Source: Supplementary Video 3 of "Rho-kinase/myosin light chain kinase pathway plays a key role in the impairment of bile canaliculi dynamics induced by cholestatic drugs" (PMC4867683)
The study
The authors culture human HepaRG cells and primary human hepatocytes, film their bile canaliculi (BC, the spaces between hepatocytes into which bile is secreted), and test how drugs linked to cholestasis affect them and what part Rho-kinase, myosin light chain kinase and myosin play.

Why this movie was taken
It is part of the basic description of untreated cultures. The label reads "SCHH untreated cells": primary human hepatocytes from adult donors, plated on collagen and overlaid with matrigel (sandwich culture). No drug and no fluorescent marker; the image is greyscale phase contrast, in which the paper treats bright objects as BC. In SCHH most BC are described as tubular and connected in a network. One field is shown; the small white box at lower left is enlarged in the larger inset above it. One image per minute for 4 h at 37°C with CO2; playback accelerated 600x; no clock printed. Scale bar 50 µm (lower right of the field).

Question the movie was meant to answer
Do the bile canaliculi of untreated sandwich-cultured hepatocytes change in shape, width or brightness over a few hours, and if so, how and with what timing?

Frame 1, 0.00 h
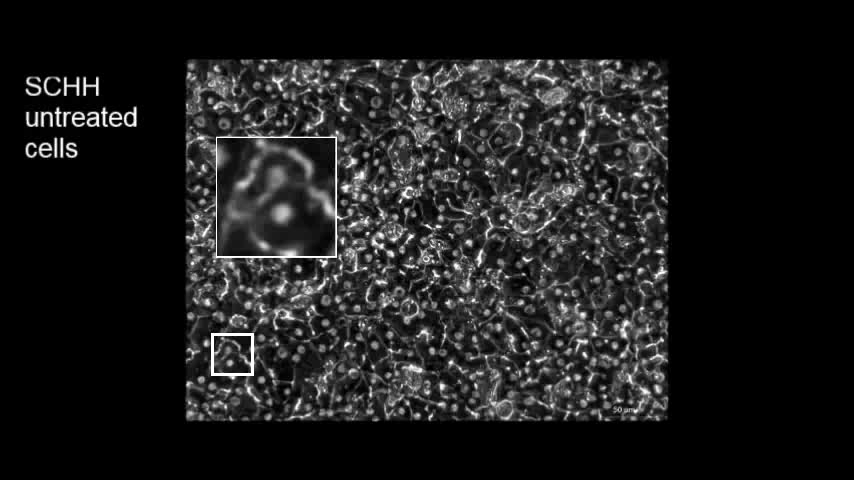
The human hepatocytes here have formed a confluent, polarised sheet, and neighbouring cells share narrow bile canaliculi along their borders. Bright tubes trace many of these borders and branch into a partly connected network, as expected when collagen below and matrigel above help hepatocytes keep their polarity. The round bright spots inside the dark cell bodies are nuclei, not canaliculi, and the larger granular round bodies are probably dying or poorly attached cells.

From other work, each canaliculus is a lumen enclosed by two or more apical membranes and sealed by tight junctions. Transporters such as BSEP and MRP2 pump bile salts and other organic anions into it, and water follows by osmosis. A pericanalicular actomyosin belt, controlled by Rho-kinase and myosin light chain kinase, can squeeze the lumen against that filling. Without drugs, the movie asks whether these tubes alternately widen and narrow on their own.

In the enlarged area, canaliculi curve around cells with two visible nuclei. Some stretches are thick and bright, others thin and faint, so the lumens are probably unevenly filled, although local depth and focus also affect phase brightness. A single frame cannot show whether any segment is filling, contracting or at rest.

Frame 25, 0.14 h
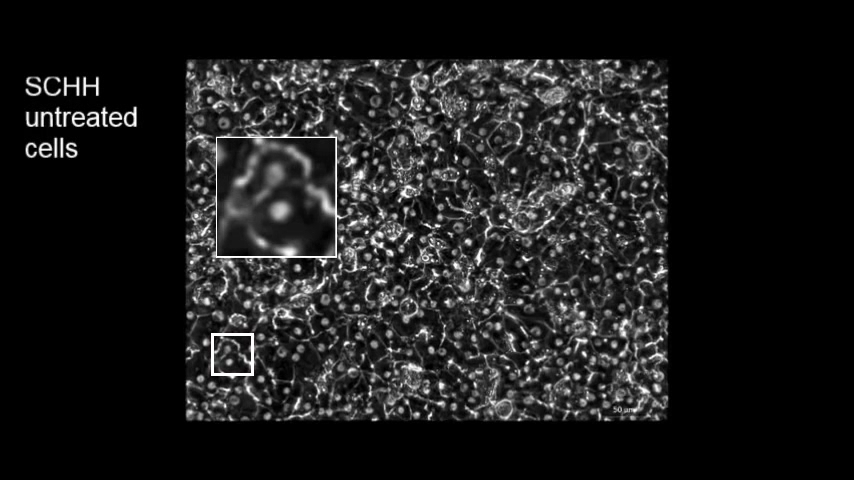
The canaliculi hold their form over these first eight minutes or so, with no clear cycle of filling and emptying. In the enlarged area, the tube arching over the upper nucleus keeps its course and its uneven, beaded calibre. The segment below the lower nucleus looks marginally brighter and the arch slightly slimmer, but both differences are too close to frame-to-frame variation and slight focus change to count as filling or contraction. Across the sheet, the branches also keep their connections.

Steady width does not mean the lumens are inactive. Secretion into them could be roughly balanced by outflow along the network and by tension in the pericanalicular actomyosin, or any change could simply be too slow or too small to resolve yet. Phase contrast shows neither bile flow nor myosin activity, so these frames cannot separate those possibilities. They do give a baseline: no large, synchronous squeeze occurs across the network on this timescale.

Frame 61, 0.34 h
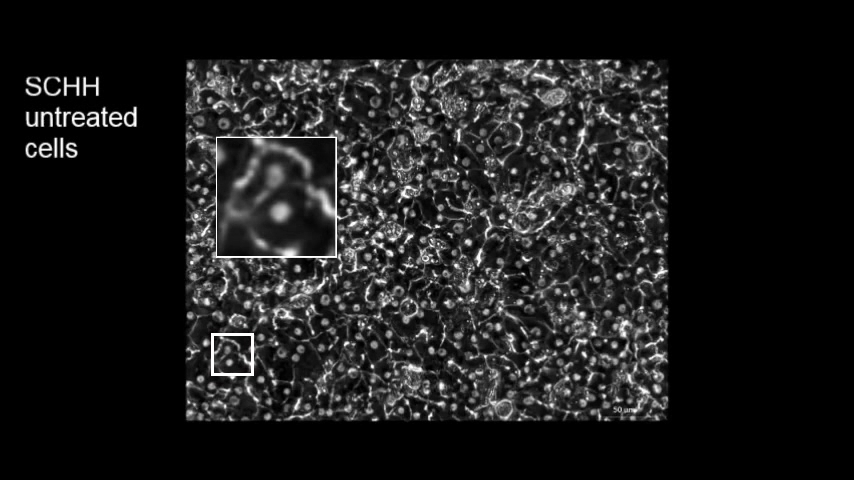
The canaliculi remain open and connected through the first twenty minutes, with no completed cycle of widening and narrowing. In the enlarged area, the arch over the upper nucleus and the thicker tube beside it keep their course and nearly the same calibre. The left part of the segment below the lower nucleus looks slightly thinner and dimmer than before, but the difference is about as small as the variation between neighbouring frames, so it does not establish contraction. It also gives no support to the faint brightening noted there earlier as the start of sustained filling.

This longer quiet stretch makes large contractions repeating every few minutes unlikely in this segment, although small or slower movements remain possible. Secretion, outflow and actomyosin tension are probably close to balance here, but steady calibre would also fit a lumen with little secretion or flow.

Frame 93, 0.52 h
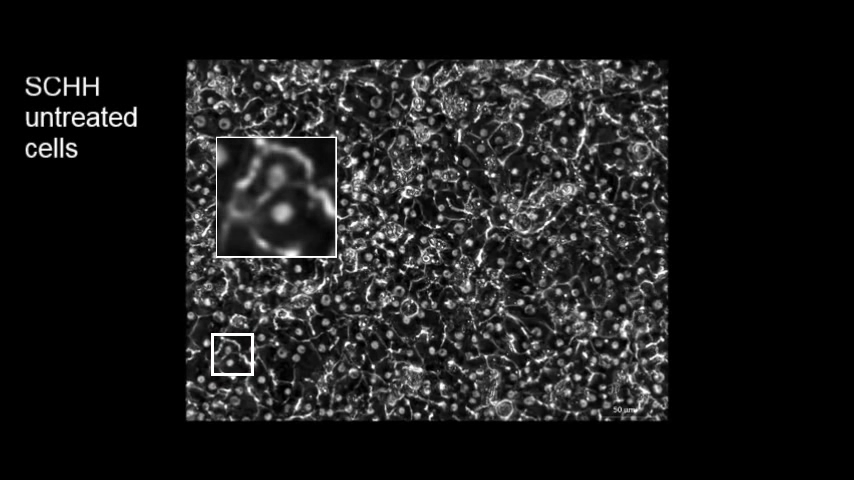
A canaliculus elsewhere in the sheet narrows within minutes, while the enlarged segments hold steady. This short, beaded tube is still bright near 0.32 h, is thin and faint by about 0.4 h and stays so, although nearby nuclei look unchanged. So quick a loss fits wall tension expelling fluid, or release through a briefly opened connection or leak, better than slow drainage, but nothing here reports which.

The right limb of the arch over the upper nucleus looks slightly slimmer than in the first minutes, but loses almost nothing more in this interval. The thick neighbouring tube and the segment below the lower nucleus keep nearly the same calibre, so the quiet balance inferred there still holds. The network keeps its layout and its average brightness, so the narrowing is a local event and not a synchronous squeeze. It also shows that some lumens can change in minutes, faster than anything seen yet in the enlarged cells.

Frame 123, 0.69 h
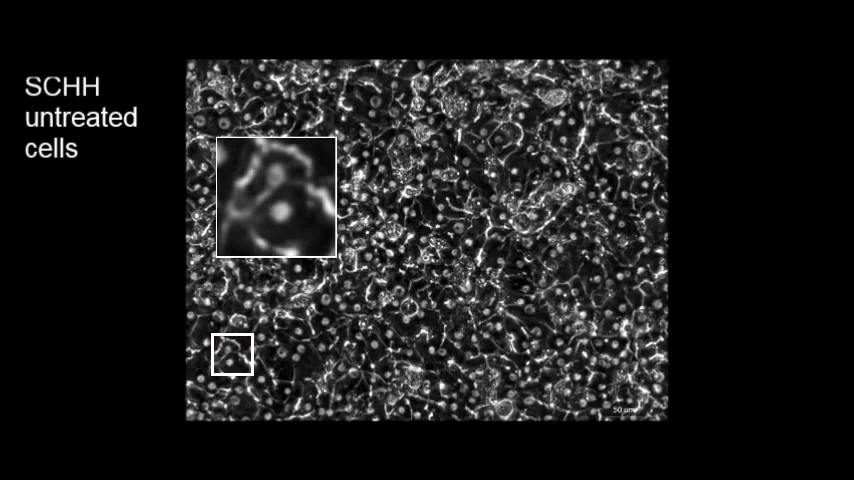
The arch's right limb loses volume while the thick canaliculus beside it fills. Over these ten minutes the limb loses roughly 40% of its brightness above background and ends faint and finely tapered, whereas the crest stays bright. The stretch of thick tube nearest the junction becomes about 15% brighter. The nuclei stay equally sharp, and a focus change would not readily produce opposite changes in two adjoining tubes.

Fluid may have passed from the limb into the thick tube, which would fit rising wall tension along the limb or lower resistance at the junction. The two changes could equally be independent: secretion outpacing outflow in one lumen and the reverse in the other. A faint gap already separated the limb's tip from the tube, so continuity between them is not shown, and small movements of the bordering cells could also reshape the limb. The beaded canaliculus that narrowed near 0.4 h has not refilled, and the wider network shows no coordinated squeeze.

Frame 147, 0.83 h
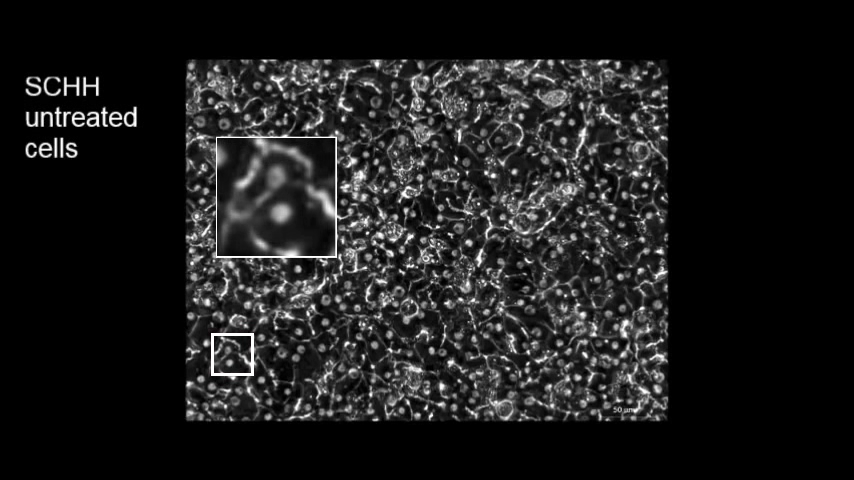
The thick canaliculus stands at about its fullest, while the arch's right limb stays nearly empty. Since the first minutes the thick tube has become about a fifth brighter along its near and middle stretches, and over these eight minutes it levels off. Secretion probably exceeded outflow there earlier and is now roughly matched by wall tension and outflow. The limb neither closes off nor refills, so the loss seen by 0.69 h was not a brief squeeze followed by prompt recovery.

The lower nucleus and the segment beneath it seem to sit very slightly farther from the arch, probably because the cell shifted a little or the field drifted. That displacement carries part of the segment toward the edge of the enlarged area, so its thinner look there is not evidence of contraction. The wider network keeps its branches, with no coordinated squeeze, and the beaded canaliculus that narrowed near 0.4 h is still faint.

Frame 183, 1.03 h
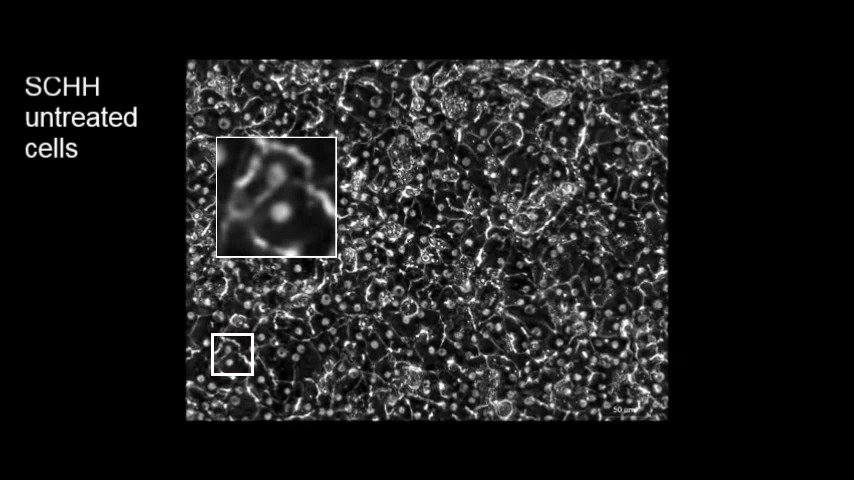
The thick canaliculus beside the arch has passed its fullest point and begins to narrow from the junction outward. Over these twelve minutes the stretch nearest the arch loses roughly a quarter of its brightness above background, the middle and far stretches only about a tenth, and the nuclei stay similarly sharp. Wall tension or outflow probably now exceeds secretion, first at the junction. The arch's right limb, already faint, does not brighten, so it shows no sign of receiving that fluid.

Elsewhere a small, bright canalicular pocket where several thin tubes meet loses most of its brightness in about ten minutes, leaving little more than the crossing of the thin lines. That fall is faster than the loss in the thick tube and resembles the beaded canaliculus at 0.4 h. A local contraction of the surrounding cells or a sudden release of pressure could cause it. The neighbouring canaliculi keep their courses, so lumens empty singly and not as a network.

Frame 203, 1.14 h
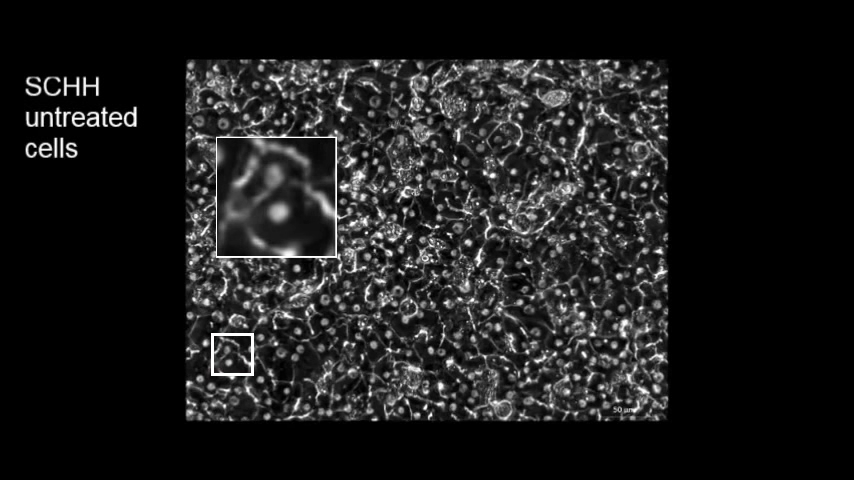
The thick canaliculus keeps narrowing at the junction with the arch, while its far end holds. Over these six to seven minutes the stretch nearest the junction loses about another seventh of its brightness above background, the middle about half as much, and the far end almost nothing. The loss is therefore graded along the tube, as expected if tension or outflow acts first near the junction, or if fluid is being pushed away from it.

The arch's right limb fades a little further and stays kinked. The crest, the bead beneath the lower nucleus and the short tube across the upper nucleus each dim by about a tenth. Because these changes are small and simultaneous, a slight focus change or cell movement may account for them. The pocket that was emptying elsewhere by 1.03 h is now barely distinguishable from the thin tubes that meet there, and has not begun to refill.

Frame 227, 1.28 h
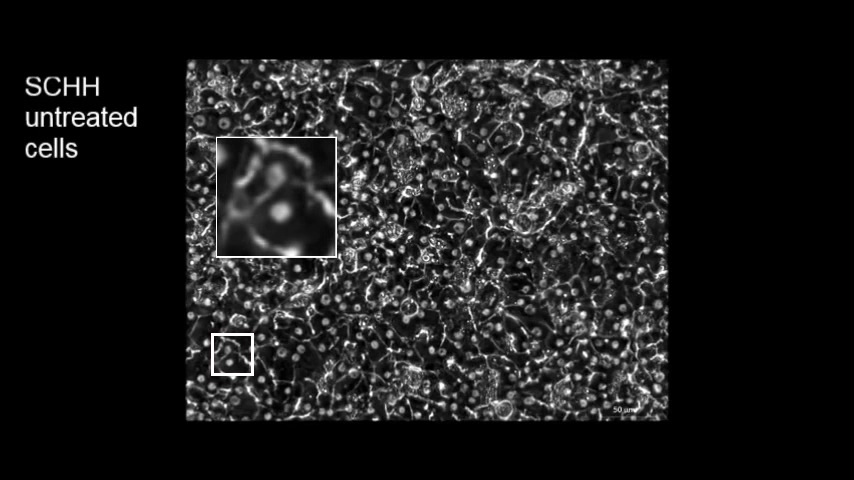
The thick canaliculus beside the arch goes on narrowing from its junction end, where about half of the brightness it had when fullest is now gone. Over these eight minutes that stretch loses about another fifth, the middle about a tenth, and the far part stays bright. The change is gradual. The whole field drifts slightly, carrying the tube toward the edge of the enlarged area, so its shorter look there is not evidence of contraction.

Local wall tension or outflow probably exceeds secretion at that junction, although a small shift of the bordering cells would also contribute. The segment beneath the lower nucleus and the short tube across from the thick one hardly dim further, so the earlier hints of loss there are not strengthened. No connected stretch swells, and the wider network shows no coordinated squeeze.

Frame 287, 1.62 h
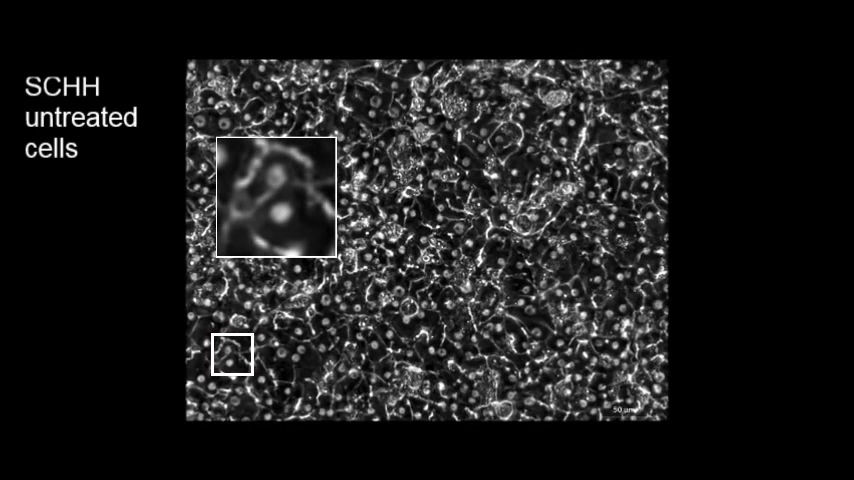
The thick canaliculus beside the arch narrows faster, and the loss travels along it. Over these twenty minutes its middle stretch loses about half of its remaining brightness above background and the far end about a third, while the stretch at the junction is already thin and faint. Half of the loss is reached near 1.2 h at the junction, 1.5 h in the middle and 1.6 h at the far end. Both nuclei stay sharp and nearly in place, so focus or drift is unlikely to explain it.

The lumen is probably losing fluid along its length, pushed by pericanalicular actomyosin tension or draining faster than secretion refills it; reshaping of the bordering cells could contribute. The faint side branch at the junction becomes easier to see but does not clearly widen, so it is not evidence of received fluid. The arch's crest and the segment beneath the lower nucleus keep nearly the same calibre. The narrowing is therefore local and slow, with no refilling yet and no synchronous squeeze across the network.

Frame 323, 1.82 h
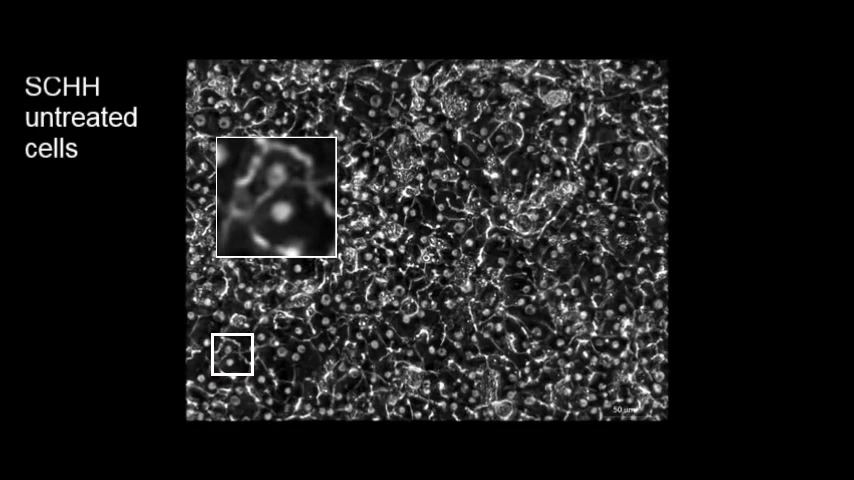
The thick canaliculus beside the arch keeps losing calibre, and the narrowing now includes the far end, which had stayed bright longest. Over these twelve minutes that last bright stretch loses over a third of its brightness above background, leaving most of the visible tube a thin, faint line. The neighbouring nuclei and the arch stay similarly sharp, so focus loss is unlikely, although the far end lies close to the edge of the enlarged area.

The narrowing has therefore progressed for nearly an hour, starting near the junction with the arch. That order would fit fluid being pushed away from the junction by wall tension, but drainage with weak secretion, or reshaping of the bordering cells, would look alike. The segment beneath the lower nucleus may be slightly fuller at its tapered end, too little to count as filling. The arch's crest holds its calibre, so lumen volume still seems to be set locally, and no rebound has begun.

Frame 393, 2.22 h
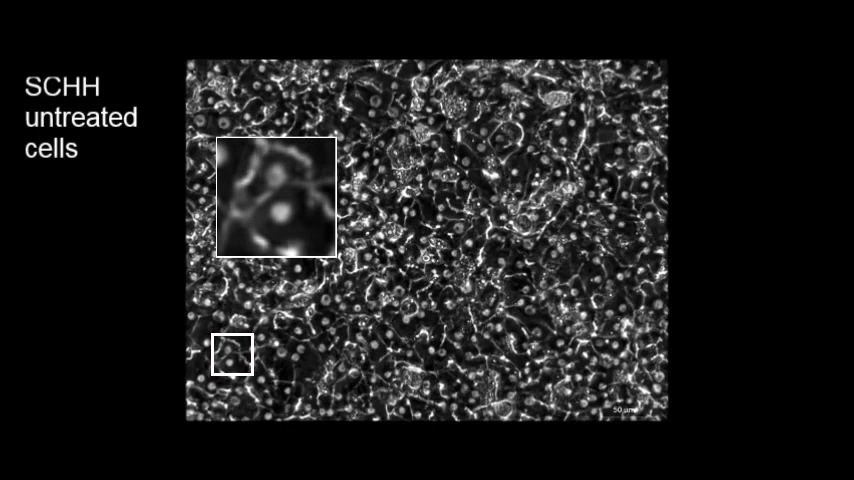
The canaliculus beside the arch reaches its narrowest near 2.0 h and is beginning to refill by the end of these 24 minutes. The stretch nearest the junction turns first, just before 2.0 h, and the far end near 2.1 h, the same order in which they narrowed. The gain is still small, and the tube becomes more kinked and uneven. A collapsed lumen whose apical membranes have not shortened to match its volume could buckle this way, although uneven actomyosin tension or movement of the bordering cells would also fit. The arch's crest looks slightly finer, and the segment beneath the lower nucleus barely changes.

Elsewhere, a short bright lumen close to a long canaliculus loses most of its brightness in about ten minutes from 2.05 h, far faster than the enlarged tube narrowed. One long, straight canaliculus also starts to look slimmer. Contraction or sudden release is more likely than slow drainage in the quick case. The events differ in time and pace, so the network is still not squeezing synchronously.

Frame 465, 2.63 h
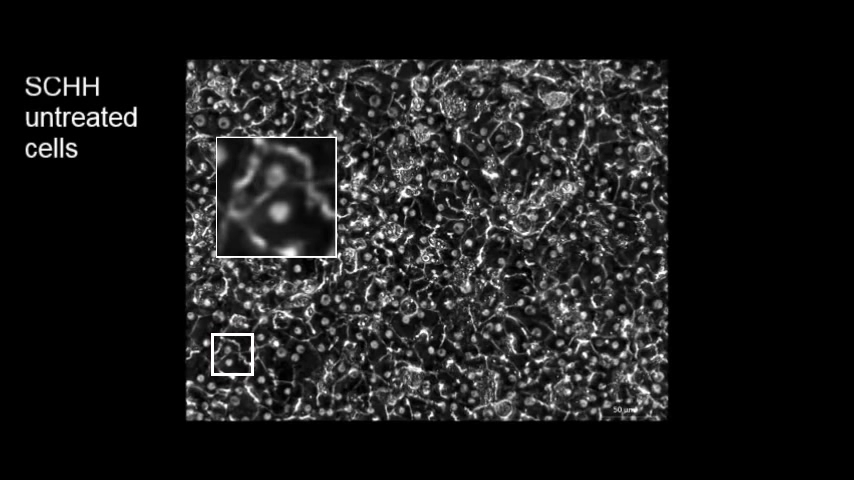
The canaliculus beside the arch is clearly refilling. Over these 24 minutes its stretches regain a third to three quarters in brightness above background, gradually and without an abrupt jump, and the adjoining limb of the arch also looks a little fuller. The nuclei stay similarly sharp, so focus is an unlikely cause, although a small drift brings more of the tube into the enlarged area.

Wall tension has probably eased, letting secretion or fluid from connected lumens re-expand the tube; reshaping of the bordering cells could contribute. Its persistent kinks suggest that it is still only partly filled. The segment beneath the lower nucleus looks slightly slimmer, so volume still seems locally set. Narrowing from about 0.95 h, a minimum near 2 h and slow reopening suggest a cycle lasting several hours, not yet completed. Elsewhere, the beaded canaliculus that narrowed near 0.4 h had refilled slowly to nearly its earlier brightness, and narrows again, less deeply, near 2.5 h. That lumen has now repeated its narrowing after a little over two hours.

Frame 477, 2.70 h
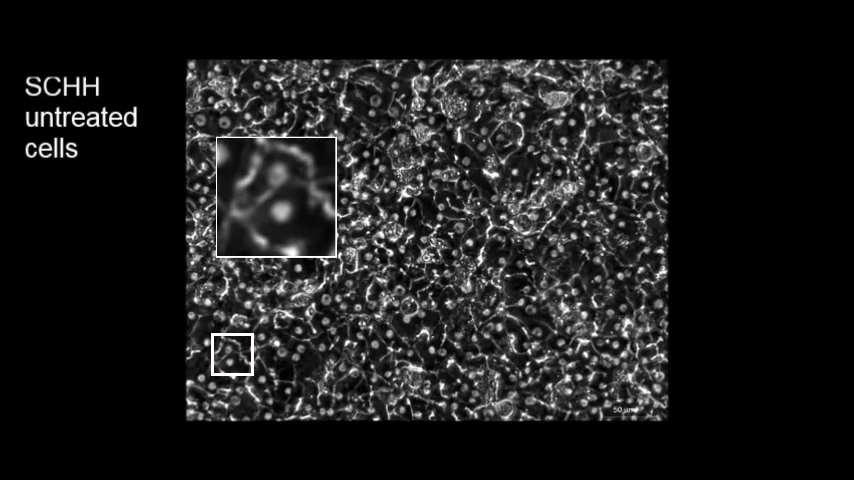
The canaliculus beside the arch continues to refill over these four minutes, by roughly a tenth in brightness above background along its length. Its far stretch is bright and its middle still kinked and thinner. The lower nucleus keeps its brightness, so the gain is unlikely to come from exposure. The step is small and the upper nucleus looks marginally softer, so it only supports the slow reopening already seen and does not mark a new phase.

Secretion into the lumen, or inflow from connected lumens, probably still exceeds outflow and wall tension. The arch, the limb across the upper nucleus and the segment beneath the lower nucleus keep nearly the same calibre, so the filling remains confined to the one tube. The cycle is incomplete, and the wider network shows no coordinated change.

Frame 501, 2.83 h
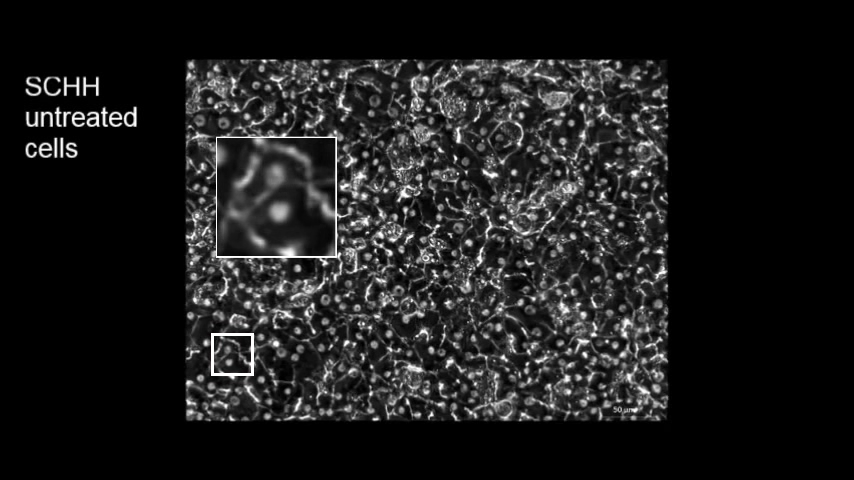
The canaliculus beside the arch refills only slowly over these eight minutes, by a few per cent along its length, and its middle becomes more continuous with the junction. A small shift of the cells changes how much of the far end is visible, so its look at the edge should not be read as renewed contraction. Secretion or inflow probably still exceeds outflow slightly. The smoother middle would also fit fluid spreading along the lumen, or a slight relaxation of uneven wall tension.

Elsewhere, a cluster of small bright lumens, which had been filling for well over an hour, loses most of its brightness within about ten minutes. Several neighbouring pockets fade together, so adjoining hepatocytes probably contracted at the same time, or the pockets share an outlet that opened. Nuclei nearby remain visible, which argues against loss of focus. The segment beneath the lower nucleus and the rest of the network hold their form, so coordination, if real, reaches only a few cells.

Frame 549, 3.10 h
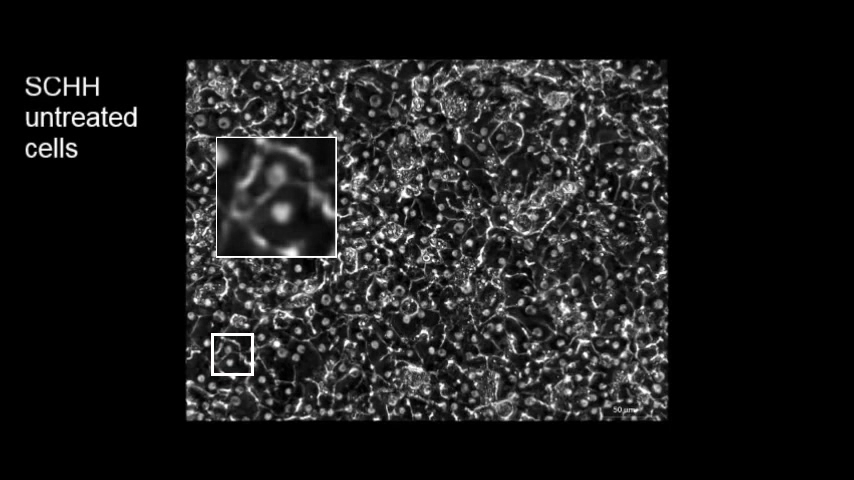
The canaliculus beside the arch keeps filling, mostly along its middle and far stretches. Over these 16 minutes those stretches gain about a sixth to a fifth in brightness above background, while the stretch nearest the junction changes little and loses nothing. Secretion or inflow therefore probably still exceeds outflow and wall tension, with the far end filling fastest. The arch, the short tube across the upper nucleus and the segment beneath the lower nucleus do not follow in step. The faint line between the two nuclei is probably a cell border or very thin canaliculus and does not fill.

Elsewhere one of the widest lumens, which had swollen over the first hour or more and stayed full, narrows abruptly near 2.9 h to a slimmer tube that remains open. A straight canaliculus in another part of the sheet also starts to thin by the end. A full lumen that narrows in minutes fits contraction or pressure release. Distant events need not be coupled, and the network's average brightness stays flat.

